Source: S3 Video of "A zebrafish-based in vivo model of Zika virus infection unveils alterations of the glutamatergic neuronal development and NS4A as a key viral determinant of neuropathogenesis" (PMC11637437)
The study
The authors inject ZIKV, or RNA encoding single ZIKV proteins, into very early zebrafish embryos and examine survival, body shape, movement and brain development in the embryos and larvae.

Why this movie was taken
It belongs to the tests of individual viral proteins. In vitro transcribed RNA was injected into one-cell embryos about 1 h after fertilization; water was the control. Larvae were filmed at 3 days post-fertilization to judge motor activity by eye. The caption names a water control (mock) and a ZIKV NS4A RNA group. A title in the last frame reads "ZIKV NS4A-NS4B" (the precursor of two viral proteins), so the file seems to join several clips, including a group the caption does not list; clip order and boundaries are not stated. The view is transmitted light through a stereomicroscope, filmed with a phone at 30 frames per second, with no fluorescent marker. The round bright area is the field of view. No clock or scale bar is visible in the first and last frames; whether larvae are touched in this movie is not stated.

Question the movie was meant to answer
How do larvae in each injection group move, compared with water-injected controls?

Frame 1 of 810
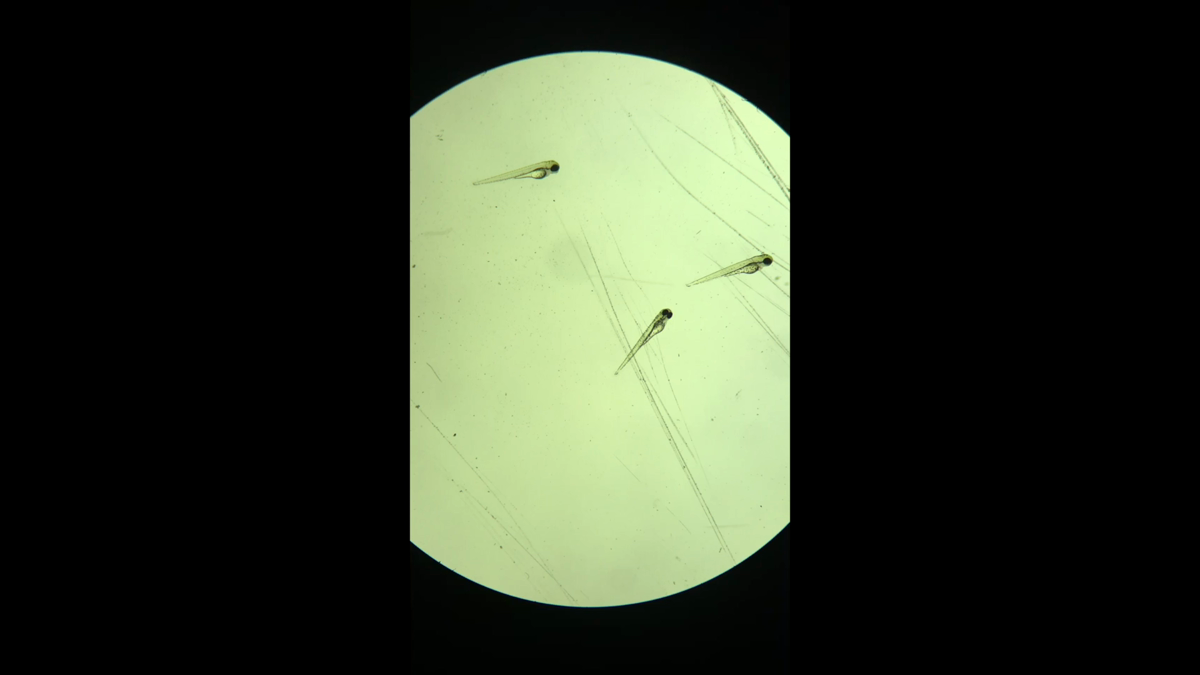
Three zebrafish larvae, 3 days old, lie at rest, and their swimming will serve as a readout of the whole motor pathway. In zebrafish generally, hindbrain reticulospinal neurons, including the Mauthner cells, receive touch and other sensory input and drive spinal circuits. Motor neurons then release acetylcholine onto the trunk muscle, and left-right alternating contractions bend the tail. At 2 to 3 days zebrafish swim spontaneously only in infrequent bursts, and frequent short bouts appear at 4 to 5 days (PMC7029186), so one quiet moment does not indicate a deficit.

RNA injected at the one-cell stage lets embryonic cells make a viral protein from early development, without a replicating virus. In other systems, ZIKV NS4A and NS4B disturb neural progenitor growth, so weak movement could reflect faulty brain development, though general ill health or muscle defects could also cause it.

These larvae have straight trunks, dark pigmented eyes and a remaining yolk with its tapering extension, so gross body formation looks sound. Two show their flank; the third shows both eyes, closer to a dorsal view. Side-lying is unsurprising, since the swim bladder usually inflates only at about 4 to 5 days, and none is evident here. No label identifies the group; it may be the water control, but that is a guess, and one still frame cannot show motor ability.

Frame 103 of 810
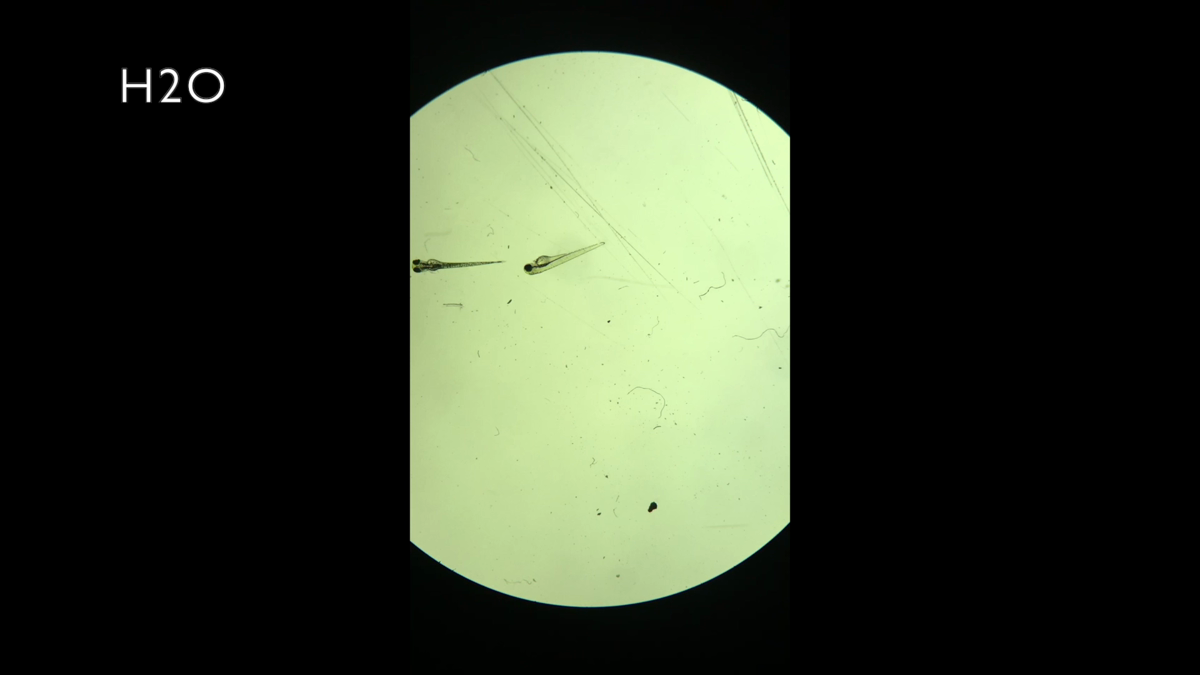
The water-injected controls hold straight trunks for about 3.4 s, with no tail bend or swimming bout in any larva in view. The H2O title confirms the earlier guess about the group. The clearest change is in one larva, which rolls back and forth between its flank and showing both eyes, at times far enough to bring its yolk to the opposite side, within a few tenths of a second and without bending its trunk. It may be adjusting its posture: in zebrafish generally, the otoliths sense tilt and vestibular neurons drive small body bends and the fins to correct it. Water motion could also roll such a light body, and the larvae shift together with the dish scratches, so their displacement is passive.

In the last 0.7 s the dish slides quickly beneath the microscope, by up to about half a body length every 0.07 s. It carries these three larvae out of view and brings in two different siblings that face the opposite way, so the change of heading is not a turn. One newcomer also rolls until its yolk lies on the other side. None of these larvae answers the sliding with a visible bend, so control motor vigour remains undetermined.

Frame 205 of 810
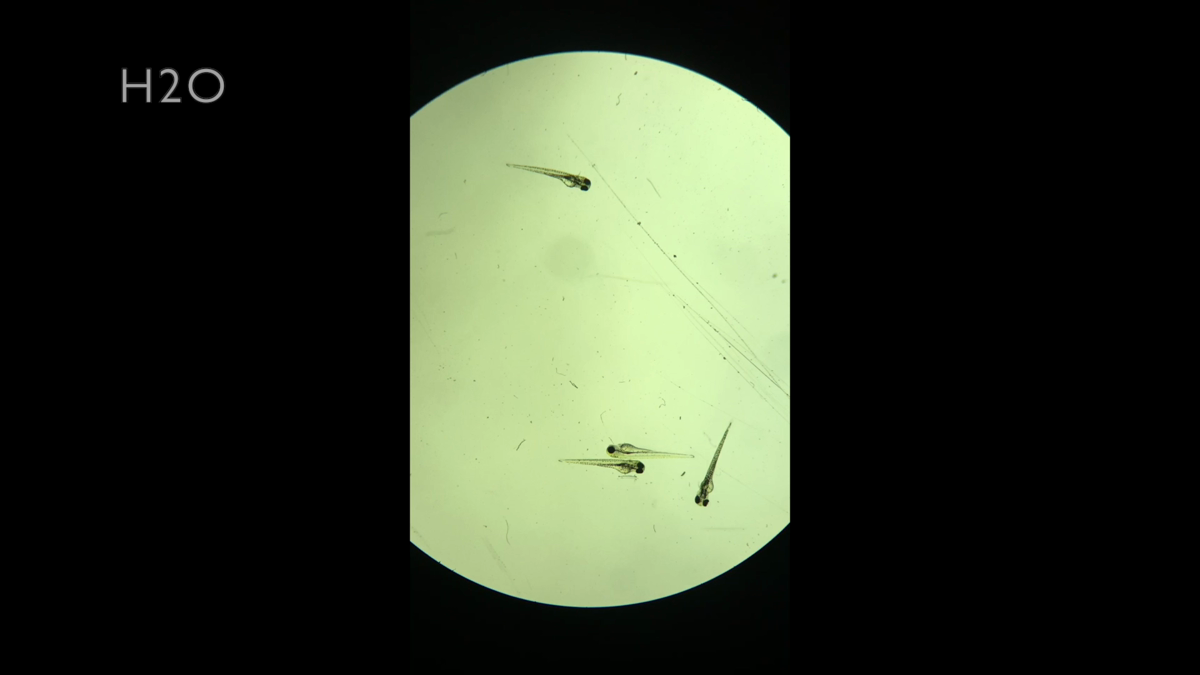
The control larvae now show that their motor pathway can drive a bend, a turn and a swim. One larva lies straight until about 0.3 s into this interval, just as the dish stops sliding fast, then bends its tail hard. Its tail tip curves to opposite sides in successive views 0.07 s apart while its head swings by about 70 degrees within half a second, and it then rests straight on its new heading. Another enters with its trunk curved and, about 0.4 s later, has advanced nearly a body length relative to its neighbour before stopping alongside it. Dish motion cannot account for this, because it would carry all of them together. The reversing bends mean that trunk muscle contracts on one side and then the other, presumably under hindbrain and spinal control. The sampling is too coarse to give the tail-beat rate.

No probe is visible; the moving dish may have stimulated hair cells through water flow or tilt, or the bouts may be spontaneous. The second swimmer later curls its tail tip once, for less than 0.2 s, without travelling. Otherwise the resting larvae shift together and a fourth appears, mostly passive displacement. Several also roll between flank and upright, as expected with imperfect balance before swim bladder inflation. This gives a baseline of brief bouts between rests, not constant swimming.

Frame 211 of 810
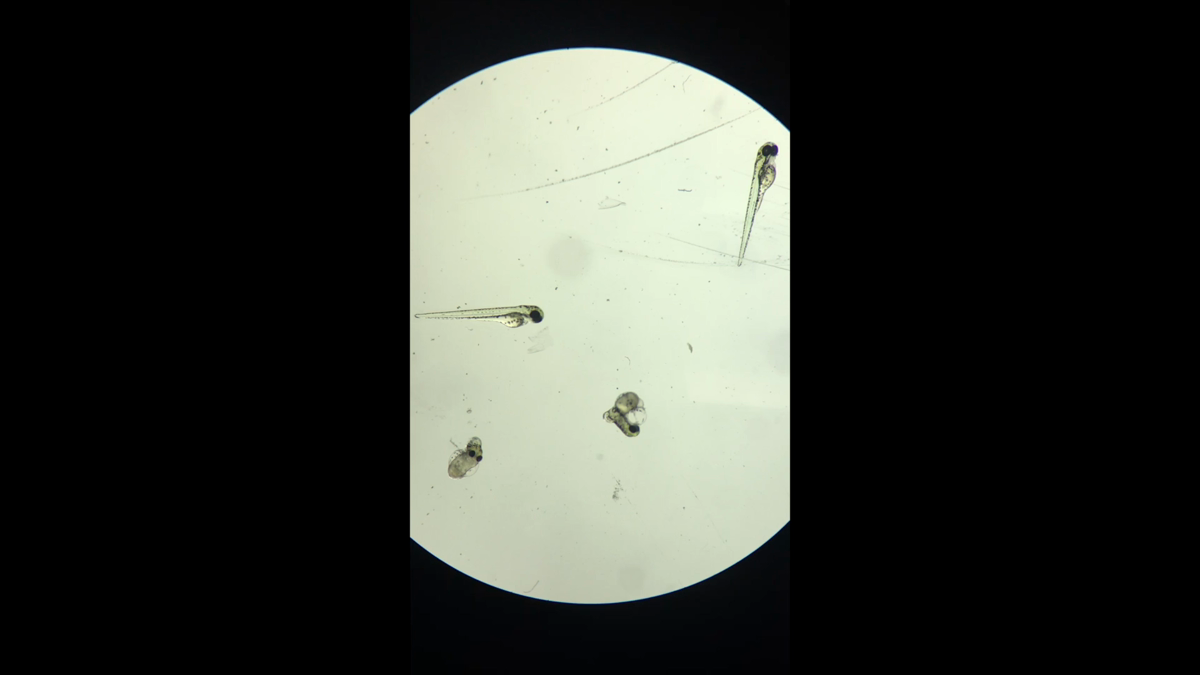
The film has cut to a different group of siblings, so this is not a change within the control larvae, which only rolled in their last moments. The H2O title has gone and no new one has appeared. These are probably larvae injected with viral protein RNA, but which one is unknown.

Two larvae have straight trunks and tapering yolks, much like controls. The other two have stunted, curled bodies, bulky yolks and clear swollen sacs, probably oedema. Their pigmented eyes show that development went well past the first day, so the trunk and tail seem hit harder than eye formation. A viral protein made from the first cleavages could disturb axis extension or tail growth, and poor heart or kidney function could cause the swelling. Uneven RNA dose might explain the mixed severity, though injection damage or general toxicity can look similar.

Such short bodies would swim poorly even with working circuits, so weak movement in them would not by itself reveal a neural defect. One frame cannot show movement.

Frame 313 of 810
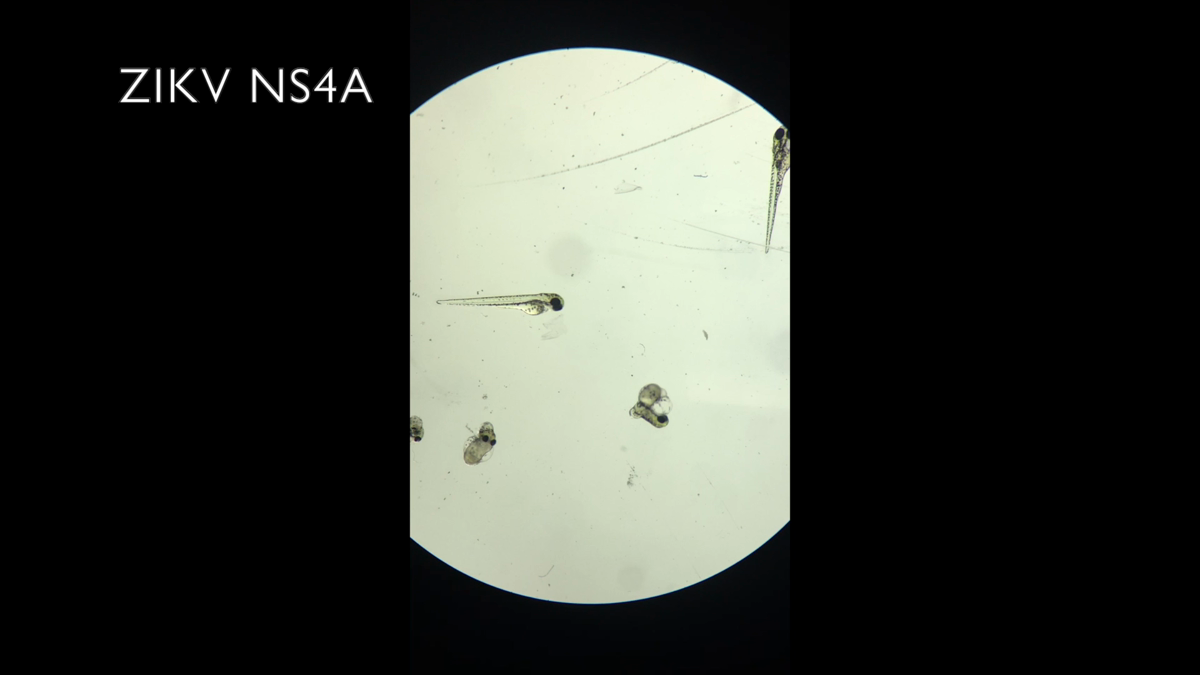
The NS4A larvae stay motionless for about 3.4 s: no tail bend, head swing or swimming bout appears in these sampled frames, in either the straight or the stunted animals. The title now confirms that these siblings received NS4A RNA. Most of their displacement is shared with the dish scratches, so it is passive, and it carries a fifth, apparently small larva partly into view. One straight larva also slowly rolls and pivots by a few degrees with its trunk unbent, more like drift or a slight balance adjustment than swimming.

The gentle dish movement evokes no visible response. NS4A could have weakened sensory input, brain and spinal circuits or muscle; in flies it impairs brain development through the ANKLE2 pathway. But the controls also rested for about 3 s before their first bouts, so this stillness does not yet show a deficit, least of all in the straight larvae.

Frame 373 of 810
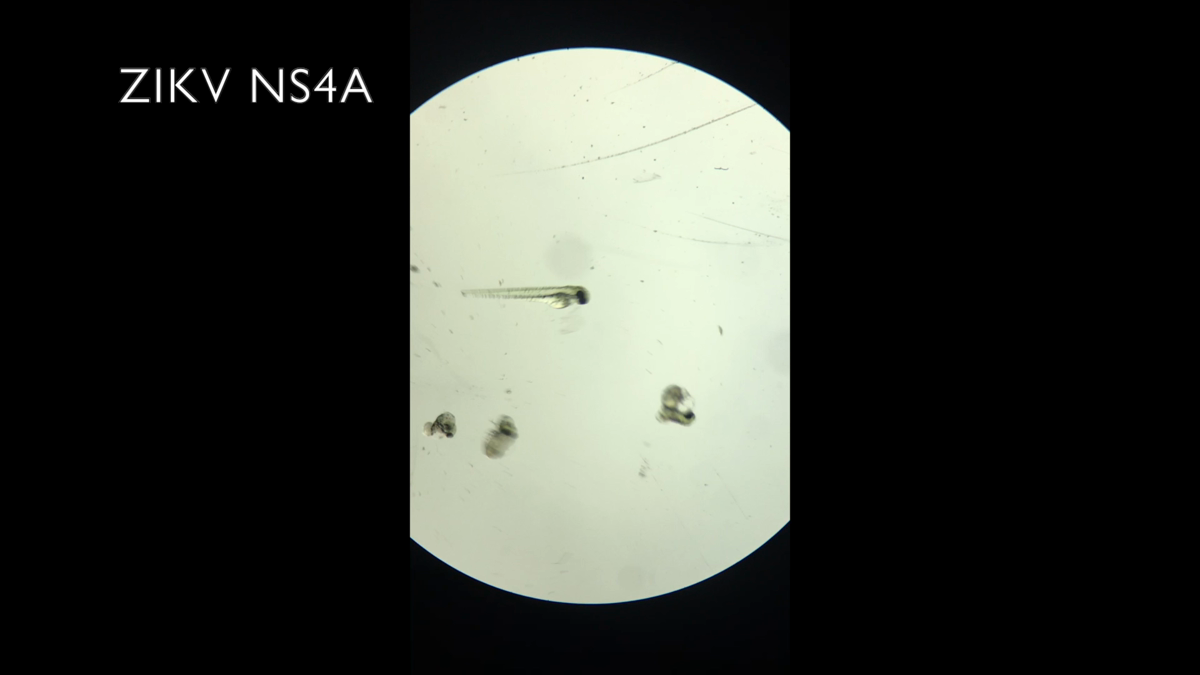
The NS4A larvae remain inactive for about another 2 s, although in the last half second the dish is jerked back and forth several times. The straight larva at the edge leaves view because it is carried along with the scratches and its siblings; it does not swim away. The same drift brings in the fifth larva, confirming that it is stunted and curled, with a pigmented eye and a bulging body. Three of these five siblings are therefore severely malformed, which probably reflects disturbed axis formation, uneven RNA dose or toxicity.

From about 1.5 s into the interval, the scratches jump to and fro by up to about 20% of the straight larva's body length, and the larvae lag behind them and slosh back. One stunted larva blurs at the first jerks, and several larvae blur in the current frame. Their lag fits water and inertia better than muscle contraction, though blur could hide a slight twitch. Such jerks could excite inner-ear and lateral-line hair cells, which in zebrafish drive escape circuits, but between them the straight larva's head and tail keep their alignment and no bend appears. With a rest lasting little longer than the controls', its motor pathway cannot yet be called defective.

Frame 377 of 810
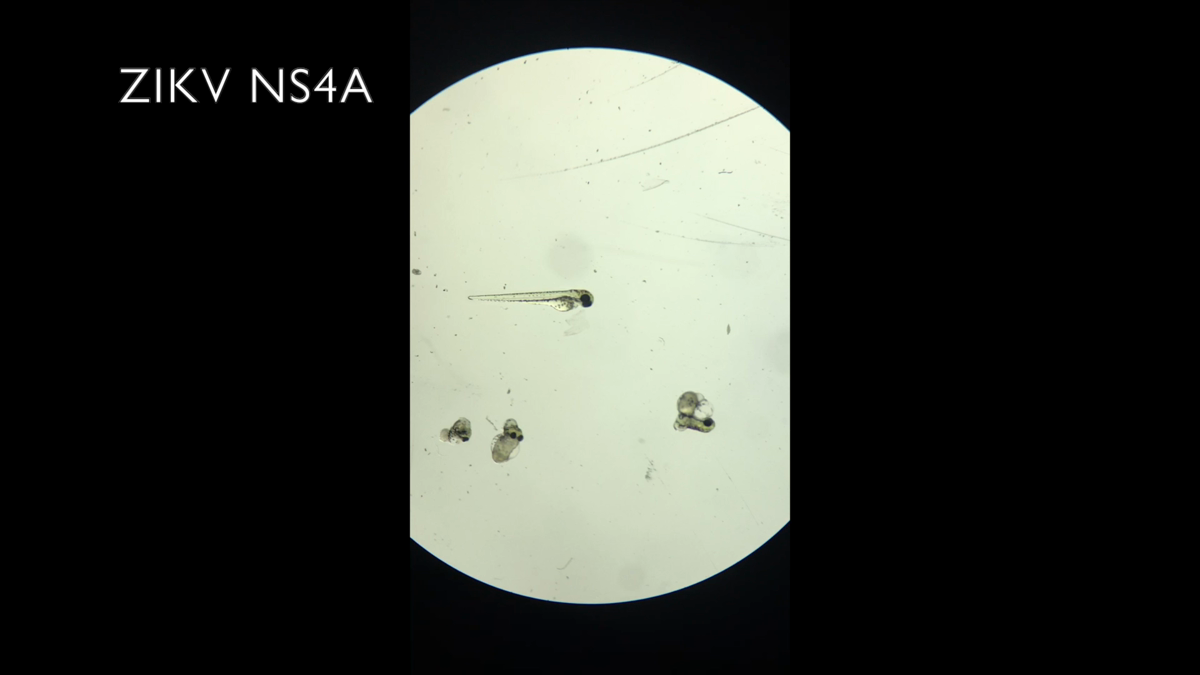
The NS4A larvae are moved by the jolt without visibly answering it. The straight larva keeps its trunk unbent and only rolls slightly from showing both eyes toward a flank view. Its stunted siblings lag behind the dish debris and then shift abruptly, two of them together and in the same direction. Shared motion like this points to sloshing water rather than contracting muscle, which supports the earlier reading of a jolt.

In zebrafish generally, a Mauthner-driven startle bend begins within about 10 ms, and the swimming after it often outlasts this 0.13 s interval. A strong response should therefore probably have shown in the straight larva, although a brief twitch could be missed. Its stillness could reflect weak sensory input, circuits or muscle, or a jolt below its startle threshold. No matching jolt to controls is available for comparison.

With the blur gone, the stunted larvae again show pigmented eyes and bulging bodies, one with a clear sac consistent with oedema.

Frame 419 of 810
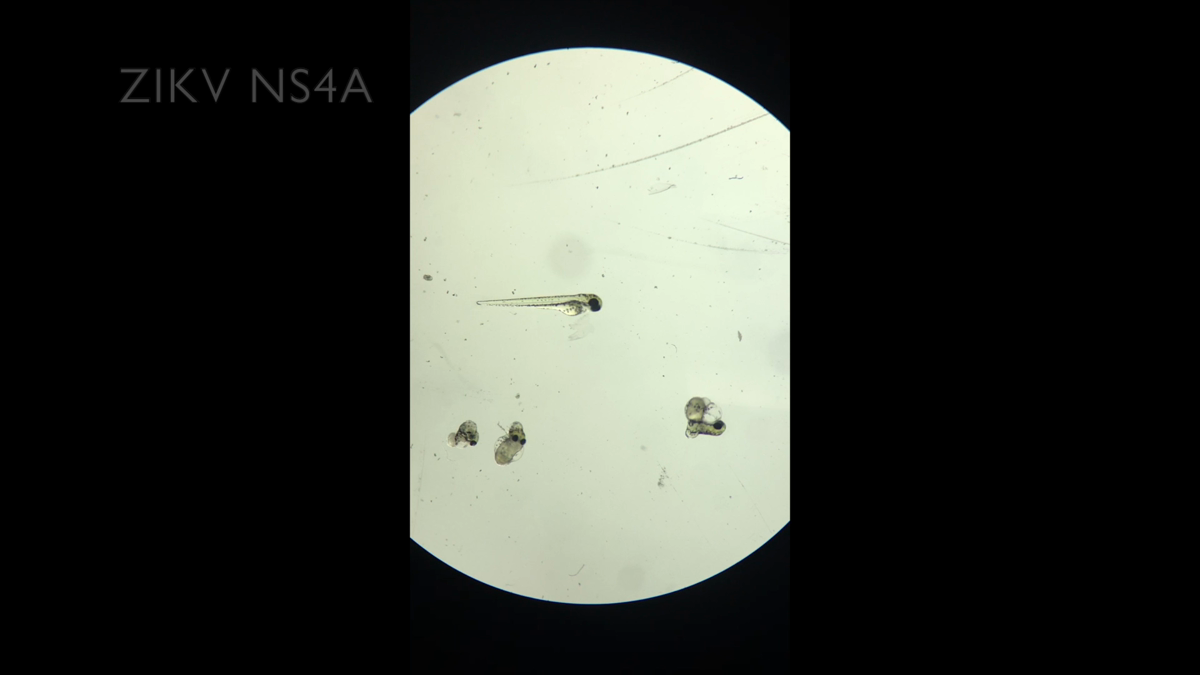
The NS4A larvae stay inactive for another 1.4 s after the jolt. The straight larva's trunk stays unbent and it makes no swimming bout, so even a delayed response to the jolt is not evident. It moves back and forth with the scratches and debris, which is passive. One stunted larva lags behind this motion and rolls slightly, ending a little closer to its curled neighbour; water flow probably explains this, though a feeble twitch cannot be excluded.

As the title fades, these siblings have been watched for about 7 s, roughly as long as the controls, which made at least two bouts. The earlier caution about a rest no longer than the controls' therefore weakens, and reduced activity is now a reasonable reading. Yet only one straight larva was followed throughout, and stimulation may have differed. No heartbeat can be resolved, so general ill health, or even death in the swollen larvae, remains an alternative to a specific defect in motor circuits.

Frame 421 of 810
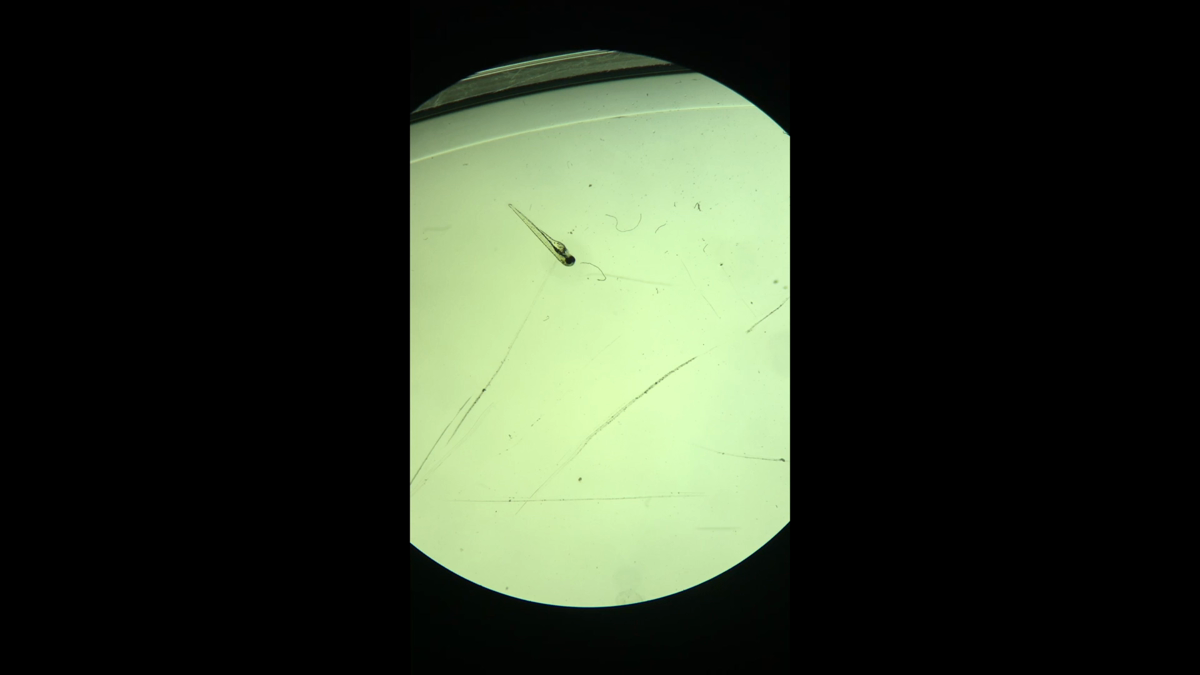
The film has cut to another dish, so the single larva now in view did not arise from any movement by the NS4A larvae, whose last frames show no swimming. The NS4A title is gone and none has replaced it. This larva probably belongs to another RNA group, perhaps NS4A-NS4B, but that is a guess; it could also be another NS4A animal.

It lies on its flank near the dish wall with an unbent trunk, a pigmented eye and a yolk that tapers toward the tail. Its body axis therefore extended and its eye developed without the severe stunting or obvious swelling of the curled NS4A larvae. It looks shorter than the straight NS4A larva, but lower magnification could explain that, and subtle head or brain defects cannot be judged at this size.

With a near-normal trunk, this larva could test motor function more cleanly than the malformed ones. Two frames at rest reveal nothing yet about its activity.

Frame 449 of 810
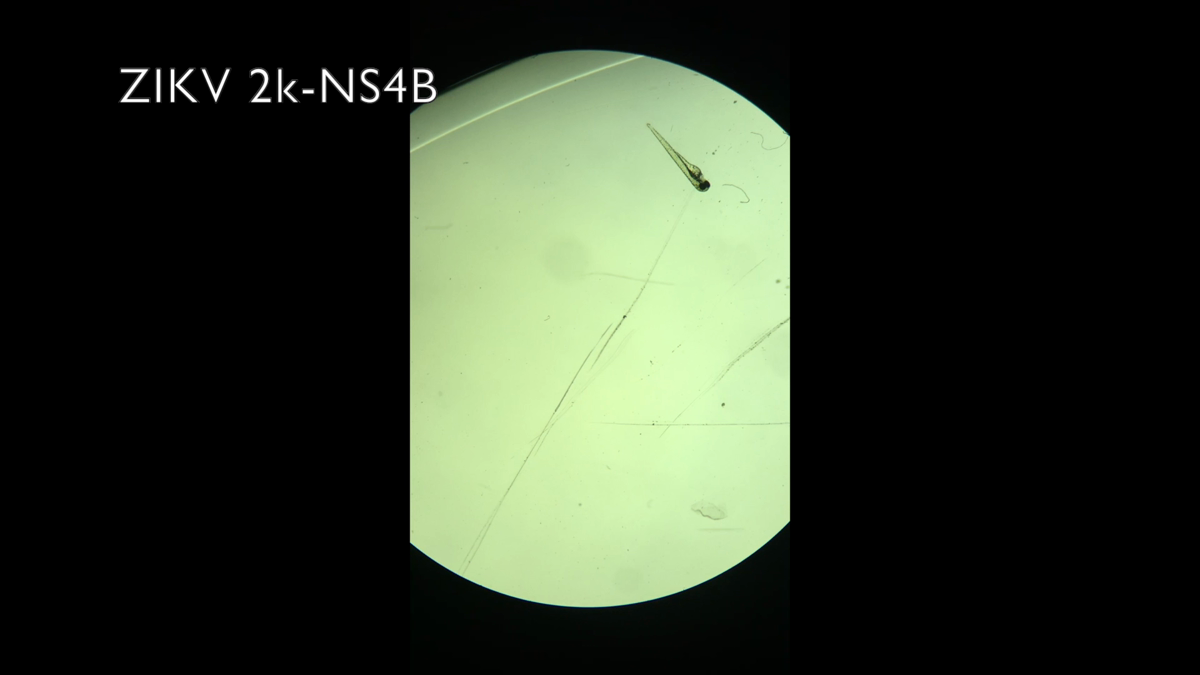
The 2K-NS4B larva makes no tail bend or swimming bout over about 0.9 s. It stays on its flank with an unbent trunk while it, a nearby fibre and the dish scratches shift together by more than a body length, so its displacement is passive. Its slight turn is also mostly shared with the dish. Moving the dish evokes no visible response, but under a second falls well within the controls' rests, so motor function remains untested.

The title corrects the earlier NS4A-NS4B guess: this group received 2K-NS4B RNA. 2K is a short signal peptide that directs NS4B into the endoplasmic reticulum membrane, where host signal peptidase normally cuts it off. In human fetal neural stem cells, NS4A and NS4B dampen Akt-mTOR signalling and impair neurogenesis. Any such effect in this larva has probably spared gross axis and eye formation, unlike in the curled NS4A siblings, though one animal cannot represent its group.

